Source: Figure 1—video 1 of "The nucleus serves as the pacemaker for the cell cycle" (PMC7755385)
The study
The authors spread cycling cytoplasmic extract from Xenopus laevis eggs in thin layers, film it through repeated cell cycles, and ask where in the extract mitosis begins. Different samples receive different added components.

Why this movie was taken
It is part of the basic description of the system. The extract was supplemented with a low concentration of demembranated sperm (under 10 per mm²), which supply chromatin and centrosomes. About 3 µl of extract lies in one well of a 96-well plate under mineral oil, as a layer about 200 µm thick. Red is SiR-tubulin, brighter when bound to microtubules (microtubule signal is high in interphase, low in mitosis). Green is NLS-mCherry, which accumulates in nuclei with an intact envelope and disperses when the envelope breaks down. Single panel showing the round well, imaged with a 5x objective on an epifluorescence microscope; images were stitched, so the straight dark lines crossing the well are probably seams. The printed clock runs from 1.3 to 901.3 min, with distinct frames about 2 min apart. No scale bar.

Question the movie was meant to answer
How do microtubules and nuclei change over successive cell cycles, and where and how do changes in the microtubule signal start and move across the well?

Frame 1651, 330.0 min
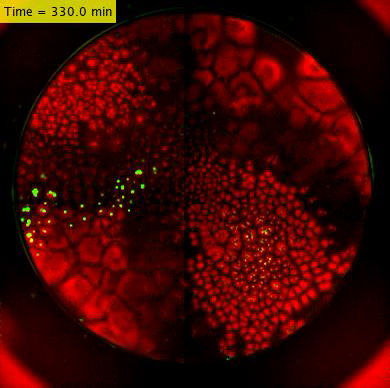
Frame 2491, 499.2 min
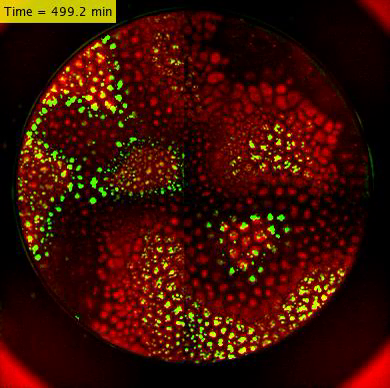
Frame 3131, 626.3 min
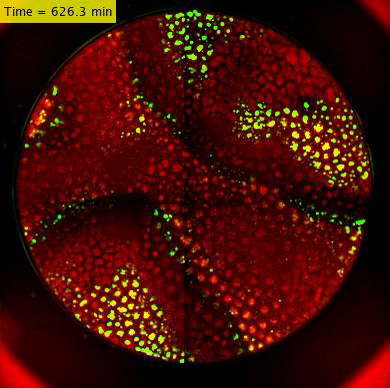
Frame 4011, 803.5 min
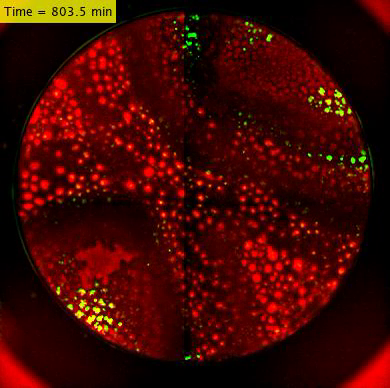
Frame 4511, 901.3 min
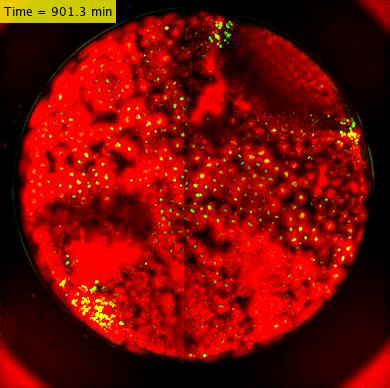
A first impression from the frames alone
Nuclear import fades from fields that still cycle, then returns when the oscillator stalls. Seen: these fields held large NLS-mCherry-filled nuclei at 541-593 min. By 671-774 min the same areas still cleared and rebuilt microtubules with almost no nuclear signal (wedges at 696 and 748 min). Small importing spots then appeared in a large share of the compact microtubule bodies at about 785-825 min, as full clearing stopped there. Established: import needs an assembled envelope and Ran-GTP. Inference: chromatin persisted through several cycles without building a visibly importing nucleus, and recovered when interphase became longer. Simple import failure from energy loss would not reverse. The intervening cycles were longer than the early 29 min cycles that did give bright nuclei, so import must also have become slower, or Cdk1 may not have fallen low enough between mitoses.

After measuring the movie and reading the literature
Oldest nuclei stop filling while cycles continue
In one dish of frog-egg cytoplasm, the five areas measured that had nuclei longest filled them later and more faintly each cycle although cycling went on, and in four of the five somewhat more signal came back once mitosis stopped.

First, the limits. Fade with return is clear in this one well and in none of the four other movies with nuclei, and the link to field age fails in all three other wells tested. No DNA, envelope or Cdk1 marker was imaged, so the cause, the survival of chromatin and the identity of the late spots are untested.

Within the well the fade is real. In 5 of 5 old fields the per-cycle peak collapses over three or four cycles: the centre goes from 218 to 122, 67, 35 and 19, and the upper left from 255 to 244, 162 and 64. Microtubules still clear and rebuild there nearly as in bright areas (red ratio 0.51 versus 0.48, period 51 versus 55 min). When full clearing stops, signal exceeds the preceding cycle in 4 of 5 fields, strongly in only two (spots 0 to 23 and 0 to 22). The lower right does not return. Across the well 42 of 75 faded tiles return.

Import also starts later: 10, 11, 18, 27 and then 55 min at upper left, with longer lags in all five fields, although a threshold lag partly reflects dimness. At 25 min after exit the last interphase is not ahead of the one before in 5 of 5 fields; much of the return comes from time that no earlier cycle allowed. By 42 min, however, left-middle and centre are ahead, with steeper slopes, so real recovery is possible there. In the other three, slope keeps falling. The first reader's "recovered when interphase became longer" is therefore supported as timing, not as restored capacity. As a share of the period, tile lag to half-maximum does not rise.

A uniform failure is not enough: at about the same time lower-left nuclei start in 13 min and saturate. But the other two late-colonised fields also weaken at the very end. Late brightness follows colonisation time (0.65, 106 correlated tiles), and cumulative nuclear signal predicts dimness too (-0.53), so age and use are not separable.

Bleed-through is excluded. Partial mitotic cycling remains a rival, since microtubule bodies keep their arrangement over several late cycles, as does chromatin loss, since most fields regain far fewer spots than before.

Both figures of this experiment, Figure 1 and its supplement, stop at cycle 10 or 420 min, and the text read does not mention the effect. Nolet et al. is nearest: inhibited import gives small dim nuclei and longer cycles. What remains new is field-specific loss and partial return in one undrugged well.

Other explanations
1. Incomplete Cdk1 swing leaving partly mitotic interphases (about 20%). For: microtubule bodies keep their pattern between late interphases (0.80-0.82 left-middle, 0.73-0.76 centre, 0.5-0.6 lower left). Clearing became shallower over the movie in both groups (0.41 to 0.51 faded, 0.36 to 0.48 bright). Against: tile clearing barely differs between groups late, swing does not track nuclear brightness (0.04), and persistence in still-bright right nuclei also reaches 0.70. Tubulin is indirect; not excluded.
2. Chromatin lost or scattered by failed segregation (about 15%). For: compartments stop dividing, and returning spots are well below the earlier maximum in 4 of 5 fields. Against: gradual dimming, and spots reappear from 0 to 22-23 in 2 of 5 fields.
3. Local shortage of free NLS-mCherry (about 10%). For: the display hides cytoplasmic probe. Against: fields brighten again. Untested.
4. Late spots are probe stuck to dying microtubule bodies (about 10%). Against: not every body has one, saturated red areas lack green, spots begin before red saturates. No DNA dye, so not excluded.
5. Display or phase sampling: rejected; per-cycle maxima fall over several cycles while lower left stays bright.
6. Uniform ATP decline: not sufficient alone, given simultaneous differences between fields; it may contribute to the general slowing.

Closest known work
Nearest: PMC7314552 (Nolet 2020; passages opened). Same extract cycles with GFP-NLS in tubes; plots nuclear intensity and size against cycle number (experiment of about six cycles); the import inhibitor importazole slows nuclear formation, lengthens cycles and gives small dim nuclei. What is left as new: in one undrugged well, specific fields lose visible import over 3-4 cycles while cycling continues beside still-bright fields, and partly regain it at arrest. Its figures were not seen, so a late decline plotted there is not excluded.
PMC5922972 (Guan 2018; passages opened): late periods lengthen, modelled by ATP decline; oscillation runs without nuclei. No import lag or field effect in the passages.
PMC7755385 (source, opened): same well, early cycles only.
PMC12678481 (abstract only): Drosophila nuclear H3 availability falls before genome activation. PMC6476522 (abstract only): import factor levels matter in Xenopus embryos. Neither is this phenomenon.

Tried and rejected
Looking only at equally spaced frames mixes phases, so per-cycle maxima were used. Red bleed-through: rejected. Crowding: mid-movie brightness barely predicts late brightness (-0.15), and lower left holds 34 spots where the centre held 43 in equal area, yet stays bright; cumulative nuclear signal does track late dimness (-0.53), so use over time is not separable from age. Faded areas as new wave sources: at 655-715 min the four leader tiles comprise three bright and one dark, so no claim against the pacemaker idea. Period versus late nuclear brightness: weak, 0.30. Generality of the age effect: tested and not found in 3 of 3 other wells.

